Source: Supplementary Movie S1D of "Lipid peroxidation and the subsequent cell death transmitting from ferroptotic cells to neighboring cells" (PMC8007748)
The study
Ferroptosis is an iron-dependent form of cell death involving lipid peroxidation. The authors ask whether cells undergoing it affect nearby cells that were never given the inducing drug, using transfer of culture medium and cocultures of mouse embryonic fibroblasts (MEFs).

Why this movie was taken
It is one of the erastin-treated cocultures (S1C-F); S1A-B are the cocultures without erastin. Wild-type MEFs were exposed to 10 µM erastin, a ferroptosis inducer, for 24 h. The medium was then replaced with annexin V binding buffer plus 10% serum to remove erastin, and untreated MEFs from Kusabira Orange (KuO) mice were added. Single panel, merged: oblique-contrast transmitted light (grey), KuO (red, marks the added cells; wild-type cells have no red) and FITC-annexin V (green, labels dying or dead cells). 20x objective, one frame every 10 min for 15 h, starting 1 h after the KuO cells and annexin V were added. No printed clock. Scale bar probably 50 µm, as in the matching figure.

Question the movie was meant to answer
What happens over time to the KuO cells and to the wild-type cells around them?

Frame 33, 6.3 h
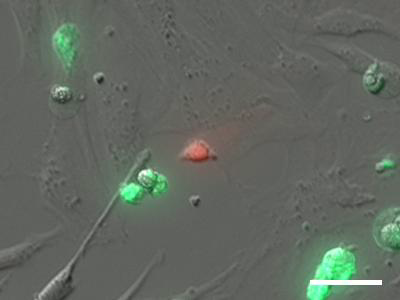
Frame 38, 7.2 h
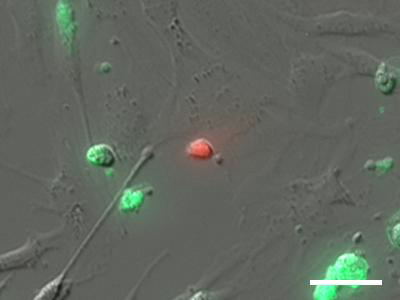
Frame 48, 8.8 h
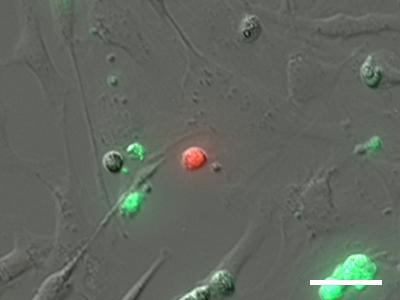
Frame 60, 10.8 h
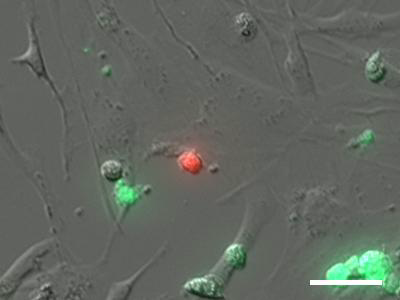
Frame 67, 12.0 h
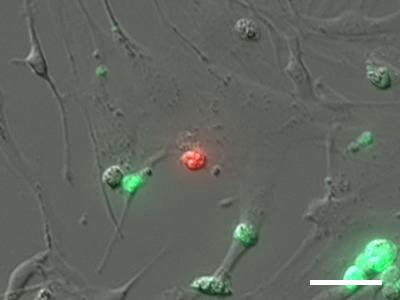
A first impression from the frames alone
The bystander KuO cell shrinks, concentrates its KuO and breaks into globules for hours without annexin labelling, unlike the ballooning wild-type corpses. Seen: from about 6.3 h the cell contracts to an 18 µm sphere (8.8 h), turns rough (10.8 h), knobbly (12.0 h) and raspberry-like (15.0-16.0 h). It stays KuO-bright, raises no large clear balloon and binds no visible annexin V. Probe exhaustion is unlikely, because a body on a neighbouring MEF process keeps gaining annexin between about 9 and 14 h. Established: apoptotic blebbing usually comes with phosphatidylserine exposure, while ferroptotic lysis usually brings swelling and loss of soluble contents. Inference: this follows neither programme cleanly. It may be a slow, non-lytic decline, a reversible detached state, or a stage before lysis. The globules could also be KuO-poor vacuoles inside the cell rather than surface blebs.

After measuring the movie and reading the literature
Bystander cells collapse without visible death stain
In films of untreated fibroblasts next to dying, drug-treated ones, all five untreated cells that could be judged rounded up and turned knobbly or hollow while keeping their fluorescent protein and taking up no visible death stain, although the paper calls such cells dying or dead; whether they were dead was not tested.

What cannot be settled comes first: these films carry no DNA dye, inhibitor or caspase reporter, so sealed membranes, death and death programme are untested.

The KuO fibroblast in S1D does what the first reader described. It contracts to a sphere about 19 µm across, roughens after about 10 h and ends knobbly, its outline growing again by a third. The brightening is mainly concentration: summed red in the outline stays at 52-55 thousand units from 9 to 16 h. A wider box gives 75-95 thousand in the spread stage, 104-107 at the peak and 98 near the end, so a small late loss (7-14%) is possible, but no sudden one. Green stays at a constant offset of 4-8 against 47-72 in labelled bodies. Lysis is probably visible to the same measure: a faintly red sphere at frame 12 and a green-tinged, balloon-bearing, red-free corpse nearby at frame 13, assumed to be one cell.

The behaviour repeats in one S1C cell and three S1F cells: 5 of 5 assessable collapsing KuO cells, in three fields, have no annexin of their own. The S1C cell reads up to 37 while touching a corpse and 5-6 once free. A sixth, in S1E, reads 26 among green corpses, and an early red body there 33-37; neither can be judged. In sampled erastin-free frames no such collapse was seen, and a round KuO cell re-spread, so rounding alone is not death.

Part of the interpretation fails. Three red-free cells, two in S1D and one in S1F, also become round, rough and unlabelled, and the ballooning sphere was probably red-tinted. The two outcomes, ballooning and unlabelled collapse, do not follow the KuO label.

The best reading is a slow decline before lysis. Retained KuO argues against large membrane holes only. In ferroptosis annexin labelling is reported before leakage and, elsewhere, late. Recovery is possible in principle: four of five cells detached and none re-spread by 16 h.

The paper shows these cells, calls them dying or dead, and names annexin as the test. Fig. 6's dead KuO cells show no evident green when apart from a corpse, and the passages read do not comment. Its flow definition counts a doubly negative cell as alive, but the filmed cells had no dye. Its flow data show more annexin-positive and more DAPI-positive KuO cells in coculture, so bystander death in the population is not in doubt. Only the use of these five cells as filmed ferroptotic deaths is weakened.

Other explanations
1. Apoptosis with annexin missed: 15%. For: shrinkage, globules. Against: 5 of 5 assessable cells unlabelled; labelling usually precedes leakage (PMC6368547).
2. Viable, rounded, vacuolated or blebbing cell that could recover: 20%. For: KuO kept; a round S1A control KuO cell re-spreads by frame 12; this same cell formed two lobes and rejoined at frames 8-16; red extensions still change at frames 71-83. Against: 4 of 5 detach and 0 of 5 re-spread.
3. Annexin used up or blocked: under 5%. For: a granular neighbour lies against the S1D cell. Against: other bodies stay or become green late; S1C and S1F cells float free unlabelled.
4. Display or channel artefact: under 5%. Green over red is visible in the merge (21.6 at frame 31); the constant 4-8 offset is probably bleed-through or chroma compression. Weak labelling below about 5 units cannot be excluded.
Cause: buffer stress, poor attachment or transmitted lipid peroxidation cannot be separated for any one cell; buffer alone did not do it in S1A-B (2 fields).
Globules: dark centres with red rims in S1F fit vacuoles; edge rings in S1C frames 78-84 fit blebs. Undecided for S1D.

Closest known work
PMC8007748 (source, opened): the same cells, called dying or dead; missing annexin visible in Fig. 6 but not discussed in the passages read.
PMC6368547 (opened, passages; nearest outside paper): FITC-annexin in RSL3-treated Jurkat cells; phosphatidylserine exposed before membrane integrity is lost. Same probe, but directly drugged suspension cells in bulk, and the opposite order to that suggested here.
PMC12500960 (opened, passages): annexin rises late in erastin ferroptosis, after membrane-dye entry begins. Fits a long unlabelled phase; differs in that dye entry is early.
PMC8085119 (search abstract only): apoptotic blastocyst cells often lack exposed phosphatidylserine, so annexin-negative death is known elsewhere.
Left as new: the per-cell time course in 5 bystander cells, red kept and annexin absent for hours after rounding.

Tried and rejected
Brightening by gain of KuO: outline sum flat after rounding. Annexin hidden by red: green over red is detectable. Probe exhaustion: other bodies remain or become green late. Clean contrast with WT cells: rejected, 3 red-free cells are also unlabelled and the sphere that probably ballooned was faintly red. S1E as a repeat: rejected, green corpses touch the cell. S1C frames 44-84 for annexin: contaminated by the attached corpse, so frames 90-91 used. Controls were viewed at 8 sampled frames each, not tracked throughout.

